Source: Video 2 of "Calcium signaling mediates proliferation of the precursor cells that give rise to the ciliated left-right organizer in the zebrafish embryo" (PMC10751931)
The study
The authors investigate what controls division of dorsal forerunner cells, the precursors of the ciliated organ that sets left and right in the zebrafish embryo. They made a new transgenic line to watch calcium in living embryos.

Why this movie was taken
It is a check of the new line, not a film of the precursor cells. Tg(act2b:GCaMP6f) embryos express the fast calcium sensor GCaMP6f in all tissues; it fluoresces more when it binds calcium. This is live confocal imaging of the embryonic olfactory pit, with no drug treatment mentioned. One panel, one channel; colour is sensor intensity in the Fiji 16-colors table (black and blue low, through green and yellow, to red and white high), not different markers. Embryo age, frame interval and scale are not given, and no clock is printed. The match rests on file number and colour table; companion films of the heart and a neuromast use the same table, so the tissue is not fully certain.

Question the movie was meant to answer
Does the sensor signal in this tissue change over time, and if so where and how?

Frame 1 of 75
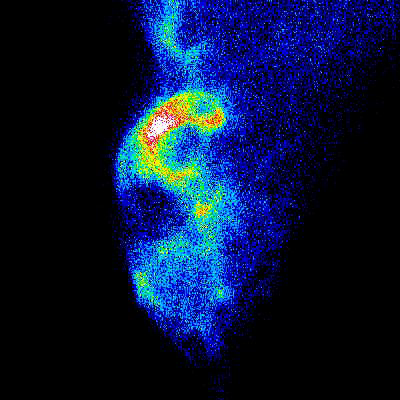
The tissue is reported to be the embryonic olfactory pit. In zebrafish a hole opens in the skin above a rosette of placode cells, exposing a cavity lined by sensory neurons, with multiciliated cells along its lateral side (PMC13478634). In olfactory neurons generally, odorant or spontaneous depolarisation opens calcium channels, and pumps then clear the calcium again. GCaMP6f, driven broadly by act2b, should brighten and dim with those swings, so the film tests whether the new line reports calcium changes in a living, apparently undrugged embryo.

At the start, sensor signal is very uneven. A curved band of tissue around a dimmer interior is brightest, saturating along one stretch of its outer wall, while a small separate focus and a broader neighbouring territory are much weaker. High calcium in that wall is one reading; thicker tissue, more sensor or better focus would look the same in a single frame, and individual cells are not resolved.

The anatomy leaves room for doubt. The gap between the curved wall and the weaker territory is nearly as dark as the water outside and opens onto it, so it is the better candidate for the mouth of the pit. The wall would then be one lip, and its interior, which does carry signal, a fold or dim cells. A heart is unlikely: the companion heart film shows a thin-walled chamber of separate cells, unlike this tissue.

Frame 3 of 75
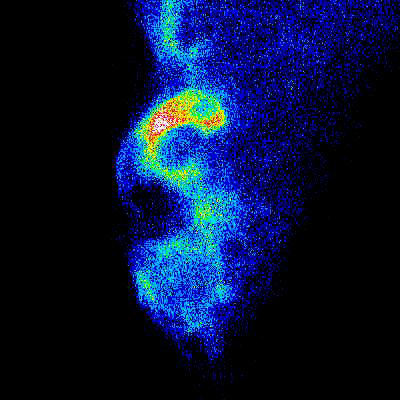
Calcium is probably falling in part of this tissue. The small separate focus fades over two frames until it barely stands out from its neighbours. The lower limb of the curved wall dims with it, and the tissue between the wall and the outer surface loses about half its displayed signal. The upper limb stays bright, although its saturated stretch shrinks. The broader, weaker territory hardly changes except along its outer edge, so uniform bleaching or a drop in illumination does not explain the pattern.

A transient that had peaked before or at the start would decay like this, as pumps and exchangers remove cytosolic calcium and GCaMP6f releases its own. The focus could be one active cell or a small cluster, but its borders are not resolved. A slight focus shift could also dim the flank, although the territory and the deeper tissue stay in place.

The wall keeps its overall shape, with no clear contraction or travelling wave, as expected of an epithelium. Three frames at an unknown interval cannot say more. Re-brightening of the same places would strengthen the calcium reading.

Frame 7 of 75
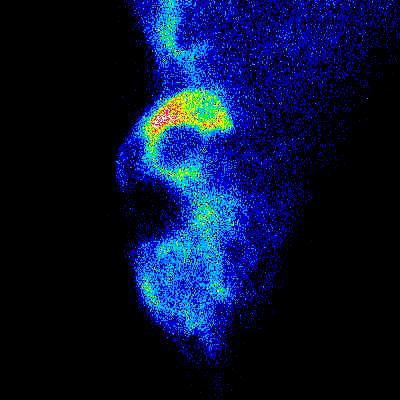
The bright wall keeps losing signal, and one end of it also changes outline. Its saturated stretch shrinks to about a quarter of its starting area and its outer limb thins, while the inner end of the upper limb extends slightly deeper into the tissue and the dim pocket near that end partly fills. The gap looks a little wider only because the tissue bounding it on the wall side dims; its deep edge and its edge along the weaker territory stay put. My earlier remark that the wall keeps its shape no longer holds for that inner end.

Falling calcium explains the loss of saturation as cells pump calcium out, but it would not by itself lengthen one end of the wall. Drift of the embryo or stage is unlikely, because the territory and the neighbouring tissue hardly move. A local change in cell shape or depth, or calcium rising in cells at that end while it falls farther out, fits better. The weaker territory stays nearly steady, and no isolated cell flashes, so nothing yet points to neurons.

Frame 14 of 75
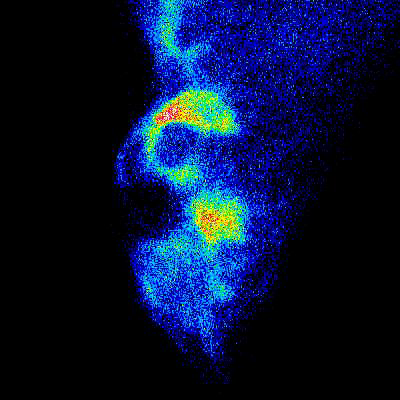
A compact patch of tissue at the deep end of the gap now fires a strong calcium transient. It glowed weakly through frame 12, then brightened abruptly in frame 13, strongest on the side nearer the gap, and by frame 14 its deeper half had followed. The outline stays in place while the wall and weaker territory hardly change, so GCaMP6f binding newly raised calcium explains this better than movement or refocusing.

The fairly sharp, angular border suggests one large cell or a tightly coupled cluster. Calcium may enter through membrane channels or leave internal stores; the film cannot tell which. Just before this, a tiny focus on the gap's margin, beside the weaker territory, more than doubled its signal in frames 11 and 12 and was back to rest by frame 14. It may be one small cell or a cell tip; that it set off the patch is unproven.

If the gap is the mouth of the pit, the patch lies where the pit floor should be, so sensory or supporting cells are possible, but a skin cell is not excluded.

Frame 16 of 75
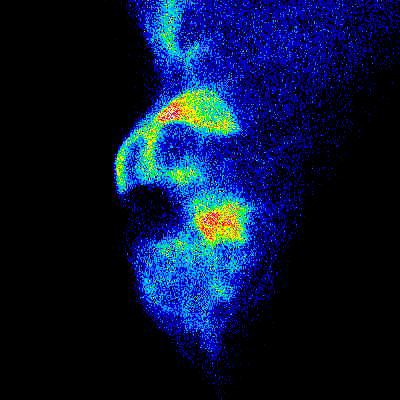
A second calcium transient now fires in a thin sheet of tissue over the outer side of the curved wall. The sheet is a faint line through frame 15, then brightens along most of its length, down to the edge of the unlabelled gap, in a single frame. Because it was already visible in almost the same place, a rise in calcium explains this better than movement into focus. Its thinness and surface position suggest a flat skin cell seen edge-on, though no cell borders are resolved. The neighbouring limb of the wall also brightens slightly, either responding itself or catching blurred light.

Meanwhile the first patch stays high and rises a little, so its calcium entry or release still balances or exceeds removal. The two sites lie on opposite sides of the gap and fire about three frames apart, with no wave seen between them; they may be independent. The outer flank I described dimming earlier may have included this sheet.

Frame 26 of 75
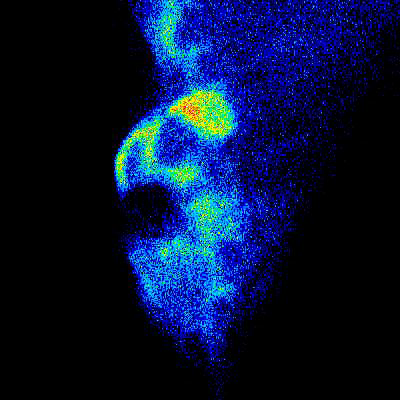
The thin outer sheet now fires repeatedly, while the compact patch recovers from its single transient. The sheet's calcium peaks at frames 17 and 18, falls about two-thirds of the way back by frame 21, climbs to a second peak near frame 24 and is declining again now. Because it returns in the same place, this is better explained by renewed calcium entry or store release than by focus drift. Two peaks do not yet make a rhythm.

The neighbouring limb of the wall and the dimmer strip between them rise and fall in step with the sheet, while the lower-limb tip does not. That makes blurred light alone less likely; sheet, strip and limb may be parts of one cell, or tightly coupled cells.

Two small foci on the gap's margin also flash: one beside the patch at frames 19 and 20, and the focus beside the territory again at frames 21 and 22, just before the sheet's second rise. In both, signal falls by half within about a frame, whereas the sheet takes about one and a half to two and a half frames and the patch nearly three, so sensor unbinding does not set the pace of the slowest recovery.

The upper limb stays bright but becomes rounder and less saturated.

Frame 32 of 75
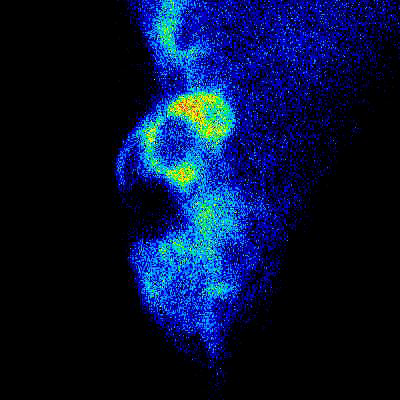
The sheet's second calcium transient ends while calcium probably rises at the inner end of the lower limb. The sheet fades over about five frames to a faint line with its arc intact, so its cells are clearing calcium rather than leaving focus. No third peak follows, which argues against a regular rhythm so far.

The lower-limb tip brightens gradually to about frame 29, then stays high. It keeps its place, so calcium entering or released faster than it is removed fits well, although a small focus change could contribute. Such a slow rise to a plateau differs from the patch's abrupt firing and resembles sustained signalling more than a single neuronal spike. The patch stays near its low level.

The limb beside the sheet falls with it, back to about the level it had before the sheet first fired, and so does the strip between them. That supports one cell or closely coupled cells, with the limb holding more resting signal. The bright wall now more nearly encloses its dim interior, which still carries more signal than the dark gap and so is probably tissue rather than open water.

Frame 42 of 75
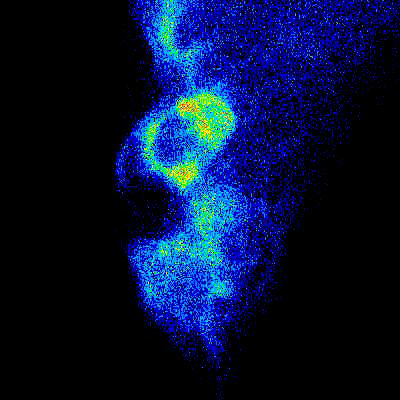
The tissue is mostly quiet over these ten frames: no compartment fires an abrupt transient. The thin outer sheet stays a faint arc with no third peak, the focus on the gap's margin does not flash, and the compact patch stays low. These cells can hold calcium low for longer than the whole earlier episode lasted from peak to peak.

The inner end of the lower limb keeps its high signal and looks slightly broader. It has now lasted well beyond the sheet's transients, so its cells either balance continued calcium entry or release against removal, or simply contain more sensor in this focal plane.

The upper limb changes gradually. Its strongest stretch persists to about frame 37, then shrinks, while signal becomes more even across its rounded inner end. Calcium may be settling there, or cells there may be shifting; the surrounding tissue stays in place, so any movement is local.

No beat or travelling wave appears. In the companion heart film of the same line the wall brightens and contracts every 12 frames, so the lack of any such cycle here fits an epithelium.

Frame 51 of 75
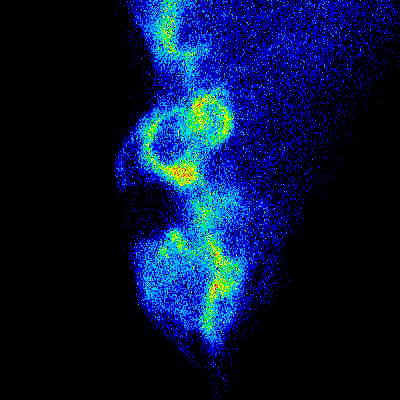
The deep edge of the broader, weaker territory now fires a strong calcium transient, ending the quiet spell. It holds low signal through frame 49. In frame 50 the end of a long, narrow strand nearest the compact patch brightens, with a side patch, while its far end is still at rest; by frame 51 the far end has followed. Calcium activity therefore spreads along the strand within about a frame, through one elongated cell or a row of coupled cells. A faint strand already lay there, so calcium entry or store release fits better than movement.

The small focus on the gap's margin, beside the territory, flashes a third time in frames 50 and 51, in the same place as before. It makes that margin seem to bulge, but the territory's outline elsewhere holds, so no contraction is evident. Focus and strand firing together could share a trigger; two coincident frames cannot show it.

The lower-limb tip stays high and strengthens slightly. The upper limb's inner end gradually becomes a rounded body with a brighter rim and dimmer centre, possibly one large cell with less sensor in its nucleus. Neither changes abruptly with the strand.

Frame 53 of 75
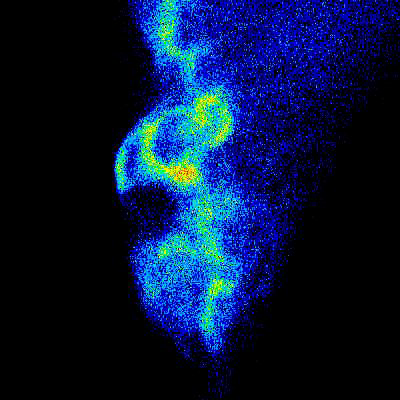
The thin outer sheet fires a third calcium transient while the deep strand partly recovers. The sheet is still faint at frame 52, then brightens along its arc by frame 53, most strongly toward the gap. It stays in place, so renewed calcium entry or store release fits better than refocusing. Coming nearly thirty frames after the second peak, this is irregular activity. The strip and limb beside the sheet brighten in the same frame, as they did in both earlier transients, which again suggests one cell or coupled cells.

The strand and its side patch dim over two frames, most clearly at the end nearest the compact patch, where the rise began. Much of the far end's signal remains, so this recovery is only partial. The small focus on the gap's margin dims too, falling most of the way to rest within two frames, and the apparent bulge goes with it.

Each time so far, the sheet has followed a flash of that focus: about five, two and now three frames later. That could be signalling along the margin of the pit or coincidence; no wave is seen crossing between them.

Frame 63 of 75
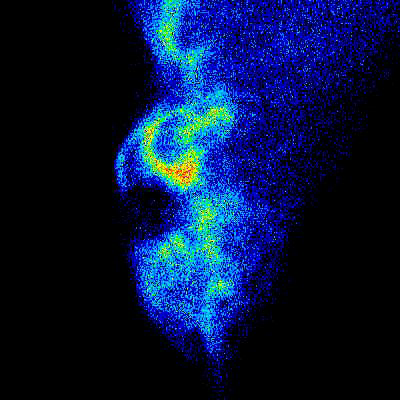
The deep strand fires a second, stronger calcium transient and the thin sheet completes its third, both peaking near frame 56. The strand climbs over about three frames along most of its length, its side patch joining in, with no clear spread this time. It then declines more slowly and is close to its resting level by frame 63, with only a small focus left partway along it. The sheet is faint by frame 60. Removal therefore overtakes calcium entry or release at both sites.

In frame 63 the small focus on the gap's margin begins a fourth flash, while sheet and strand are quiet, so it can fire alone.

The lower-limb tip and weaker territory do not flash with the sheet and strand, so brighter illumination is unlikely. The shared peak could mean a common trigger, perhaps mechanical, or coincidence.

The lower-limb tip, by contrast, strengthens gradually and extends inward. From about frame 60, the upper limb's rounded end becomes an oblique band as its outer rim fades, and the interior of the ring brightens. The territory and skin margin stay in place, so this is a local change: cells there may be reshaping or shifting in depth as well as changing calcium.

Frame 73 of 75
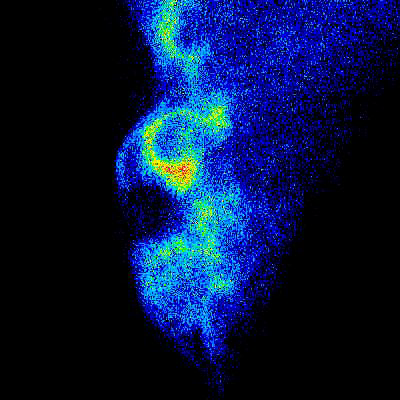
The lower limb of the ring now shows its own calcium rise, while the strand and the sheet stay near rest. The small focus on the gap's margin completes its fourth flash at frame 64. In frame 65 the lower limb and the adjoining side of the ring step up together, and the limb's inner tip climbs to a partly saturated peak at frame 68. By frame 73 the tip is back to about its level at frame 63, though still the brightest place. The territory does not rise with it, so brighter illumination is unlikely, and the rise and return in place favour calcium entry or release followed by removal. The sheet flickers slightly near frame 66 without a fourth clear peak.

This is the fourth time that activity on the wall side of the gap follows a flash of that focus within a few frames, although here the limb responds rather than the sheet.

From about frame 68 the oblique band fades where it crossed the interior, and by frame 73 only a compact spot remains at its deep end. A thin upper rim bounds a rounder interior that is still brighter than the gap, so it probably holds dim cells or blurred light rather than open water.

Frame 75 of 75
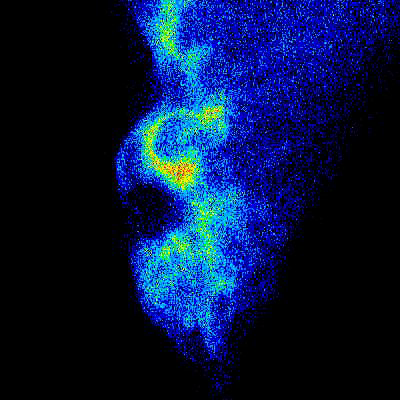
The tissue ends the film almost at rest. The sheet and strand stay low and the lower-limb tip stays highest. The compact spot at the deep end of the upper limb becomes brighter and broader, and in the very last frame the small focus on the gap's margin brightens again where it flashed before, more weakly; one frame cannot show whether a fifth flash has begun.

Over the whole film, sensor signal does change over time, and it does so locally. The patch fires once, the strand twice, the sheet three times and the margin focus four times, at irregular intervals and in place, so calcium rising and being cleared in separate cells or groups explains these events best. The lower limb adds a slower rise and return. The line therefore appears to report live calcium changes. The upper limb's slow changes are weaker evidence, because its outline changes too.

The active sites surround a dark gap open to the water, probably the mouth of the pit. The outer sheet fits a skin cell at its edge; the patch and focus could be pit epithelium. No marker shows which cells are neurons. The absence of any repeating beat fits a pit.

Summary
In living cells, calcium enters through membrane channels or leaves internal stores, then pumps and exchangers remove it; GCaMP6f brightens and dims with that balance. Here separate sites do this around a dark gap that opens to the water, probably the mouth of the pit. A compact patch at its deep end fires at frames 13–14 and recovers by about frame 26. A thin outer sheet at its lip, with the strip and limb beside it, peaks near frames 17–18, 24 and 56. A deep strand fires at frames 50–51, partly recovers, and peaks higher near 56. A tiny focus on the gap's margin flashes at frames 11–12, 21–22, 50–51 and 63–64, and another beside the patch at 19–20.

The bright ring next to the gap starts brightest and partly saturated. Its upper limb dims and changes shape through the film. Its lower-limb tip brightens to a plateau from about frame 29, then rises further from frame 65 to a peak at 68 and falls back by 73. Frames 33–49 are quiet. No regular beat appears; the only spread seen is along the strand. Real times are unknown.

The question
The movie answers partly. Sensor signal clearly changes over time, at separate sites: the patch (frames 12–14, fading by 26), the outer sheet (15–21, 21–32 and 52–60), the deep strand (49–63), the margin focus (four flashes) and the lower limb (64–73). These rises happen in place while the territory and the tissue around it stay steady and still, so local calcium transients explain them better than bleaching, illumination or drift. The upper limb's slow change (frames 1–7, 26–51 and 60–73) is less certain, because its outline changes too.

How calcium rises, and in which cells, remains unanswered. Single cells are unresolved, and no stimulus or calcium-insensitive reference is shown. The supplement names the tissue as olfactory pit and nothing here contradicts it, but no marker identifies neurons.

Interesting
1. Each of the margin focus's four flashes comes one to five frames before activity starts on the wall side of the gap: the sheet at frames 16, 23 and 53, then the lower limb at 65. It could be a trigger cell, a shared mechanical cause or coincidence. The flashes are clear; the link is suggestive, because so few events are seen. Ablating the focus, or blocking gap junctions, in longer recordings would test it.

2. The outer sheet fires three times, and the strip and limb beside it rise in the same frames. This may be one skin cell at the edge of the pit, or coupled cells. Spontaneous repeated spikes in single cells and clusters are known in mouse basal keratinocytes (PMC5919969). I am sure of the repeats, unsure of the cell type. A periderm membrane marker and gentle touch would help.

3. Calcium activity runs along the strand from the end near the patch to its far end between frames 50 and 51, but no clear spread marks its second, stronger transient. It could be one long cell or a row of cells. I have moderate confidence, because the spread occupies a single frame step. Faster imaging with a membrane marker would settle it.

